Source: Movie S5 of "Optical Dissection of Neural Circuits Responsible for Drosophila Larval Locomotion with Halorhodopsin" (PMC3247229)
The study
The authors express halorhodopsin (eNpHR, a light-driven chloride pump that silences neurons, fused to YFP) in chosen neurons of Drosophila larvae. They use light to switch those neurons off and study the circuits behind peristaltic crawling, in which muscle contraction travels from tail to head.

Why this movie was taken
It tests light silencing of sensory feedback neurons. NP2225-Gal4 drives eNpHR in class I multidendritic and bipolar dendritic sensory neurons. An intact third-instar larva, raised on food with the cofactor all-trans retinal, moves freely on a plate under a stereomicroscope at 25°C. Yellow light (540-580 nm) covers the whole body; blue light (470 nm, from the side) is added to keep eNpHR working longer. The greyscale video opens with a title card; the caption lists two parts, before inhibition and after 1 min of inhibition. Capture was at 30 frames/s; playback speed and scale are not stated. Image brightness is not described as a measure of neuronal activity.

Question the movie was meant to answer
Does silencing these sensory neurons with light change how the larva crawls, and if so, how?

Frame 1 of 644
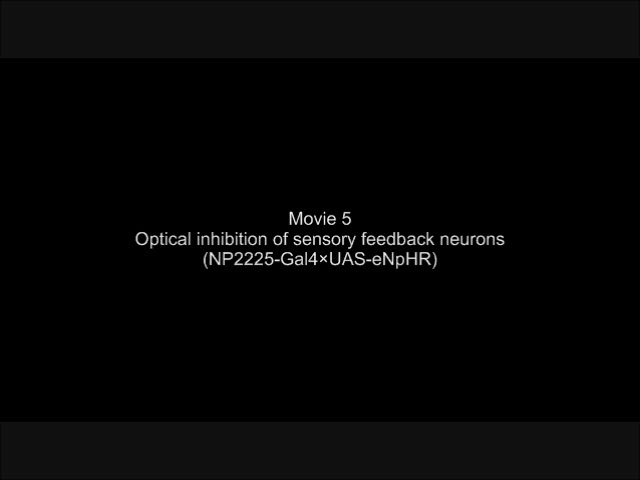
A crawling fly larva moves by passing a wave of muscle contraction from tail to head, one segment after the next. Motor neurons in the ventral nerve cord drive each segment's body-wall muscles, and central circuits can generate the basic rhythm. Class I multidendritic and bipolar dendritic neurons spread their dendrites along the body wall, where folding or stretching deforms them, and their axons report to the nerve cord. Other work suggests that this feedback tells the cord a segment has contracted, so that the wave can move on promptly; larvae with these neurons chronically silenced crawl slowly.

Here NP2225-Gal4 places eNpHR in those neurons. With all-trans retinal bound, the pump moves chloride inward under yellow light, hyperpolarizing the cells so that they fire less, while motor neurons and muscles are not the intended targets. Acute silencing also avoids the developmental compensation that permanent silencing might allow. If feedback sets the pace, waves should slow or stall; if it is dispensable, crawling should continue unchanged.

No animal is in view yet: the title card names only the genotype and the manipulation, so the larva's behaviour, and whether its sensory neurons are active or silenced, cannot yet be judged.

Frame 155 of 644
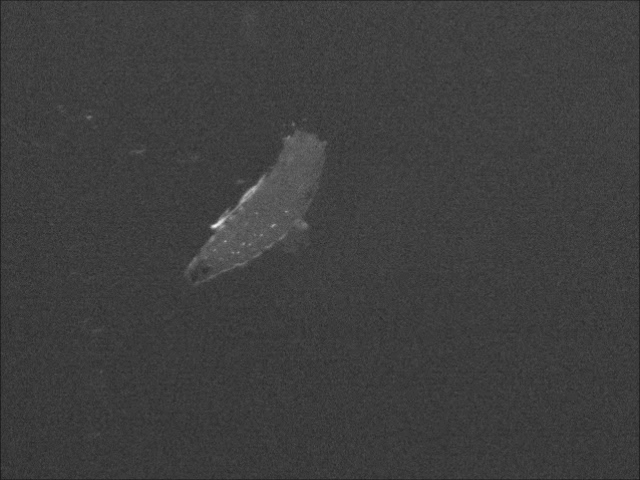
The larva is now in view in its "before inhibition" state, so eNpHR should be largely idle and the class I and bipolar neurons free to report body-wall deformation to the nerve cord. This is the animal's own baseline, with the pump already expressed, so any later change can be compared within the same individual.

The tapered end, with dark structures that are probably the mouthparts, appears to be the head; the blunt end, with small projections, is probably the tail. The trunk curves gently, which suggests that body-wall muscles are shortened more on one side, bending the fluid-filled body. Such a bend would fold the cuticle on the inner side and stretch it on the outer side, probably loading the sensory dendrites unequally.

With the larva seen at only one moment, neither a peristaltic wave nor its speed can be read yet. The bright specks probably come from the wet cuticle, not firing neurons.

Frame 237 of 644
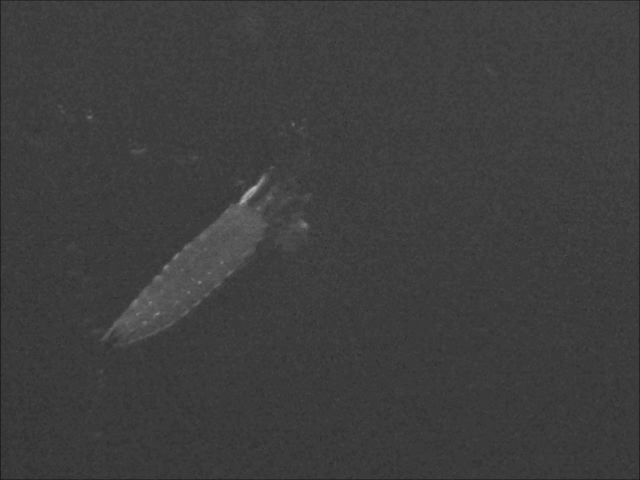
With its sensory feedback presumably intact, the larva crawls steadily forward in three strides, each carried by a wave of folding that runs along the flanks from tail to head in roughly 20 frames. The tapered end leads, confirming it as the head, and both ends advance by about half a body length, so each stride gains roughly a sixth.

Head and tail step forward together about every 26 frames, and the wave then travels up the trunk between them. The tail's contraction probably drives fluid and internal organs forward, helping the anterior segments extend to a point before the wave arrives and shortens them to a blunt shape again. In other work this pistoning phase does most of the moving of the body's mass (PMC10409504). The stride time, about 0.9 s if playback matches capture, is close to the 1.07 s measured in other third-instar larvae (PMC9199175).

The early bend has straightened, suggesting that left and right muscles now shorten more equally. Class I and bipolar neurons are probably being deformed in each stride, but their firing is not visible. This regular progress is the baseline for judging silencing.

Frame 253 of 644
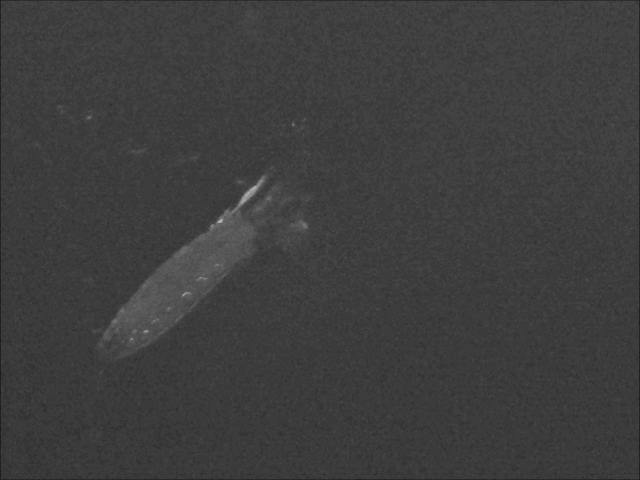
The larva finishes one wave and begins the next step: contraction sweeps through its front half, then head and tail move forward together. Cuticle bumps that lined the flank from mid-body to head disappear progressively toward the head, while the trunk behind them becomes smoother and fuller. The segments are therefore shortening and relaxing in tail-to-head order, although a slight roll of the body also shifts the surface specks sideways.

While the wave is in the front segments, the head holds its place and changes from pointed to blunt, and the tail is nearly still. In the last few frames, with the wave at the mouthparts, the tail draws in with fresh crumpling on its flank and the head pushes forward by about a twentieth of a body length. The end of one wave is thus joined to the start of the next without a visible pause.

The wave crosses the front half in about 13 frames, roughly 2 frames per segment, which fits a stride of about 26 frames. Class I and bipolar neurons would be deformed in sequence as each segment folds, probably signalling that it has contracted. Crawling still looks like baseline.

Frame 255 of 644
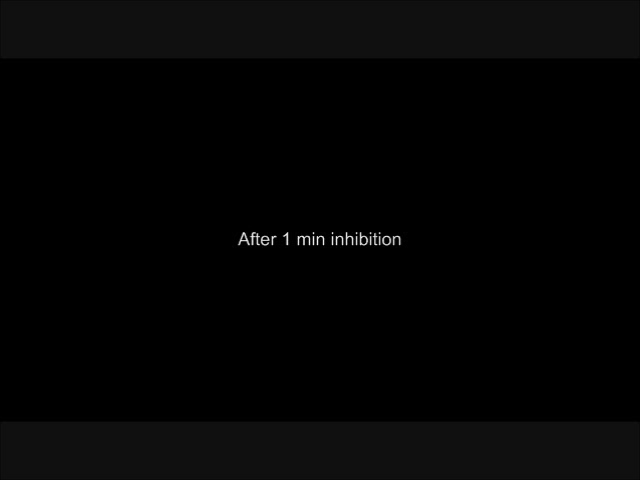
By the next scene, the class I and bipolar neurons should have been held under silencing light for about a minute; the card "After 1 min inhibition" replaces the larva mid-stride. The onset of silencing is therefore not shown, and any immediate startle or slowing is missed.

eNpHR starts pumping within milliseconds of illumination, so the minute tests sustained silencing. In other work, halorhodopsin under continuous yellow light gradually falls into an inactive state, and blue light returns it to the working cycle, which is probably why both colours are used. If the block holds, muscles would still fold the body wall, but the nerve cord would receive little report of it.

Larvae also sense blue light through their eyes and class IV body-wall neurons, so a change in crawling could partly reflect light avoidance; this movie includes no light-only control. The useful comparison will be stride rhythm and wave progress against the regular baseline.

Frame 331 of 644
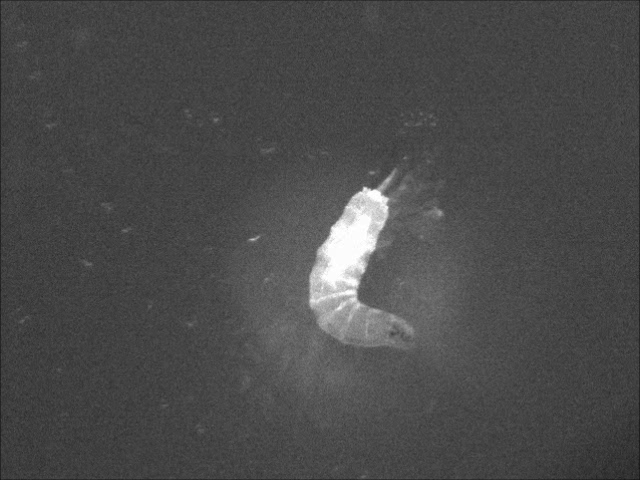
With class I and bipolar neurons presumably silenced, the larva can still contract its body wall, because its front third is bent sharply to one side, almost at right angles to the trunk. Crowded transverse folds mark the inner side of the bend, while the outer flank is smooth and stretched. This suggests that anterior muscles are shortening mainly on the inner side while those opposite lengthen. Motor neurons are therefore probably still driving muscle, and the silencing has not left the body limp.

The bend is much sharper than the gentle early baseline curve. In other work, larvae pausing between runs sweep their heads this way, so it could be an ordinary turn, avoidance of the added light, or a posture that persists because feedback is missing. One moment cannot separate these, or show whether waves still travel. The greater glare from the rear trunk probably reflects the new lighting, not neuronal activity.

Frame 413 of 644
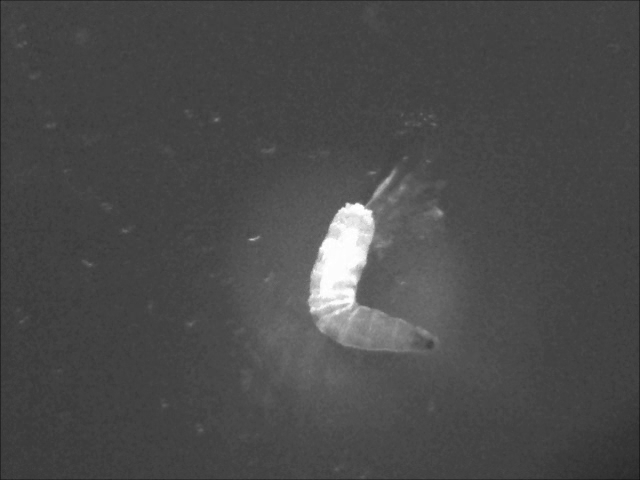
With class I and bipolar neurons presumably silenced, the larva still launches a tail-to-head contraction, but the wave creeps. The tail draws forward and the rear trunk crumples first, while the head lengthens from blunt to pointed, so the two ends still step together as at baseline but take nearly twice as long. The tail then holds still and smooths out while folding moves through mid-trunk, and by the end deep folds crowd both flanks just behind the bend. The segments ahead of the bend remain long and smooth, so the wave has not yet visibly reached the head.

At baseline a wave ran the length of the body in roughly 20 frames; here about 75 frames bring it only to the bend, assuming equal playback speed. In other work, larvae that vary their speed naturally do so mainly by changing the gap between waves, more than the wave itself (PMC10409504). A wave slowed during its travel points instead to delayed handover from segment to segment, as expected if the cord lacks its "segment contracted" report. Central circuits can still order the segments. The persistent bend or light avoidance could also contribute, although the head does not sweep.

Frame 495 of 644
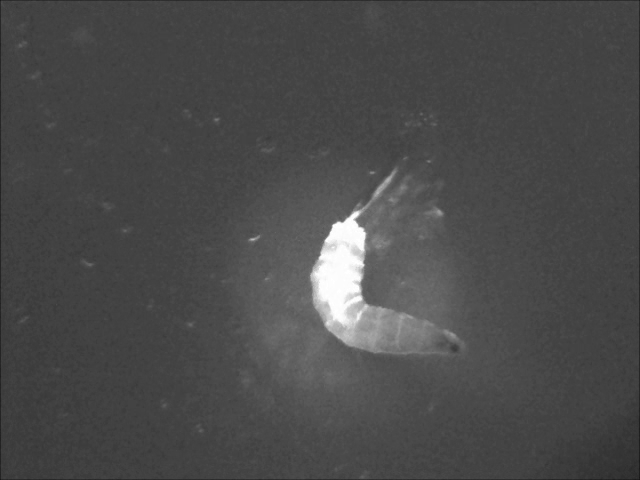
The slow contraction wave is not abandoned: with feedback presumably still blocked, the larva carries it through the bend to the head. The deep folds pass segment by segment into the front third, which shortens and crumples around mouthparts that stay almost in place, probably because the mouth hooks still grip the plate. From about frame 459 the tail draws forward with fresh crumpling while the head pushes out to a point, so one movement both completes this stride and launches the next wave. The head gains roughly a tenth of a body length.

Tail start to tail start took about 125 frames, against roughly 26 per baseline stride, so the cycle is about five times slower if playback speed is equal. Each anterior segment takes about 10 frames to hand the contraction on, against about 2 at baseline. Segment order, relaxation and the joint step of head and tail all survive, which fits central circuits generating the sequence while class I and bipolar feedback speeds each handover.

The bend stays nearly fixed on the plate while segments pass through it. In other work, waves after a turn gradually bring the rear segments into line with the head (PMC3156121), so the larva may simply be crawling round a turn already made. A direct effect of light on speed remains possible.

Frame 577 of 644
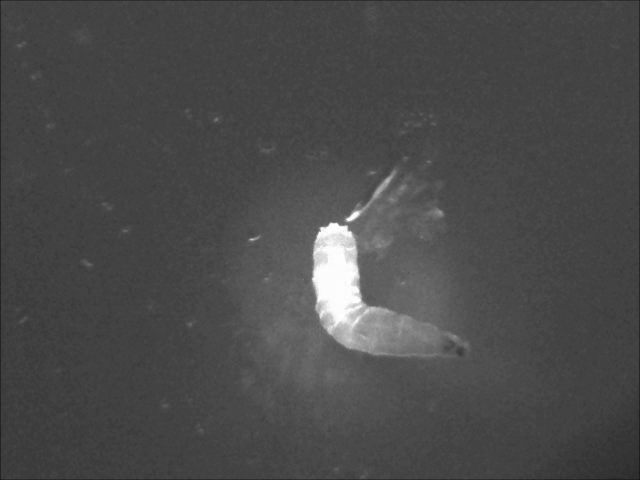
With class I and bipolar neurons presumably still silenced, the larva repeats the same sluggish stride: its second contraction wave creeps out of the tail but gets only about as far as the bend. The rear trunk starts out crumpled, then its segments relax and smooth from the tail forward, while folding shifts through mid-trunk and ends crowded just behind and at the bend. The tail draws clear of the streak on the plate early, swings slightly as the rear trunk straightens, then almost stops.

The segments ahead of the bend stay smooth and become fuller, and the head edges forward only a little, probably as fluid is displaced from the contracting trunk. At baseline pace this span would hold about three strides, if playback speed is equal.

A second slow wave makes a single hesitation unlikely. It fits delayed handover between segments rather than failed muscle drive, although the bend and direct light effects remain possible contributors.

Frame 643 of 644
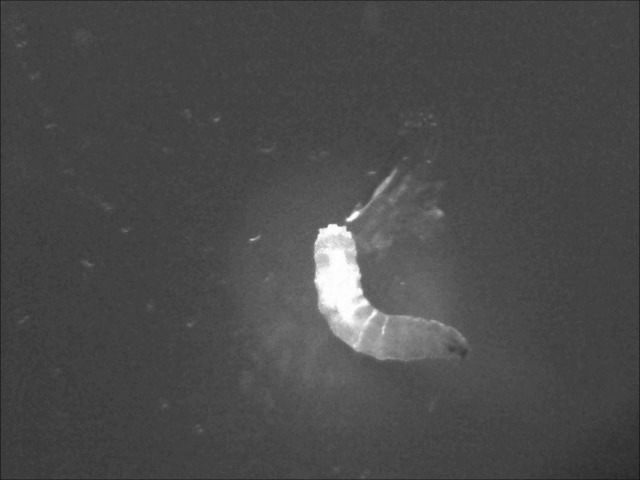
With class I and bipolar neurons presumably still silenced, the larva carries its second wave past the bend toward the head, so the wave's earlier position there was a delay, not a failure. The folds crowded at the bend move step by step into the front segments, while mid-body segments behind them relax, opening the sharp corner into a gentler curve. By the end the front third is shorter and blunter, with fine crumpling on its inner flank almost to the mouthparts. The head has barely advanced and the tail stays put, as expected before the next joint step of head and tail.

This passage fills about 60 frames without quite finishing, against roughly 13 for the whole front half at baseline, so it is at least fourfold slower if playback speed is equal. About 185 frames after the tail began this stride, no new tail contraction has started, so the second slow stride is longer than the first and already seven times the baseline cycle. Contraction and segment order survive; speed does not. This supports feedback that hastens each handover, probably by signalling that a segment has contracted. Without a light-only control or recovery period, this movie alone cannot exclude direct light effects.

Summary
A larva crawls when central circuits drive body-wall muscles in sequence from tail to head. Class I and bipolar neurons are deformed as segments fold and probably report each contraction to the nerve cord. Before inhibition (frames 155–253), the larva made three strides in about 80 frames, roughly 26 frames each (0.9 s if playback matches the 30 frames/s capture). It advanced about half a body length. In each stride head and tail stepped forward together, then a wave ran from tail to head in roughly 20 frames, crossing the front half in about 13.

After the card announcing 1 min of inhibition (frame 255), eNpHR had presumably silenced these neurons. The larva was sharply bent (frame 331) but its muscles still contracted. One wave crept from tail to head between frames 331 and 495. The next tail contraction began near frame 459, about 125 frames after the first, together with the head's extension. That second wave reached the bend by frame 577 and the front segments by frame 643, and no third had begun 185 frames after its start. Contraction, segment order, relaxation and re-initiation survived, but the larva gained only about a fifth to a quarter of its length in 310 frames.

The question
Yes: crawling became much slower while remaining organised, but the movie answers only partly. If playback speed is equal, the stride cycle lengthened about fivefold in the first slow stride and at least sevenfold in the second, and wave passage through the front slowed at least fourfold. Frames 155–253 show the baseline; frames 331–495 and 459–643 show two successive, overlapping slow strides. This supports feedback that hastens the handover between segments and argues against lost muscle drive.

The cause is less secure. One animal is shown, without a light-only or no-retinal control, a recovery period or a recording of neuronal silencing. Light avoidance and the bent posture could contribute, and the onset of silencing is not shown.

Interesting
First, the wave itself slows, while stride length changes less: roughly a sixth of a body length before silencing and perhaps an eighth during it. In other work, natural changes of speed come mainly from the gap between waves (PMC10409504), and fictive waves in isolated nerve cords last about ten times longer than waves in intact larvae (PMC5907184). The silenced larva therefore looks more like an animal short of feedback than one that is merely crawling slowly. Confidence is moderate, with so few strides and a bent body. Tracking wave and gap durations in many straight-crawling larvae, with no-retinal siblings, would test this.

Second, the bend persists from frame 331 to 643, easing only partly, but it stays nearly fixed on the plate while segments pass through it. The simplest reading is a larva slowly following a turn its head has already made, as in ordinary reorientation (PMC3156121). Impaired left–right correction or turning from the light are alternatives. Confidence is moderate for the movement, low for the cause of the turn. Silencing on one side and varying light direction would separate these.

Third, the tail starts its next contraction as the slow wave reaches the head and the head extends (around frames 459–495), the same pairing seen at baseline. Central circuits may link completion of one wave to initiation of another without this feedback, though other proprioceptors or body fluid pressure could provide the link. Confidence is moderate for the timing, low for the mechanism. Calcium imaging of motor neurons in isolated nerve cords, compared with silenced larvae, could test it.

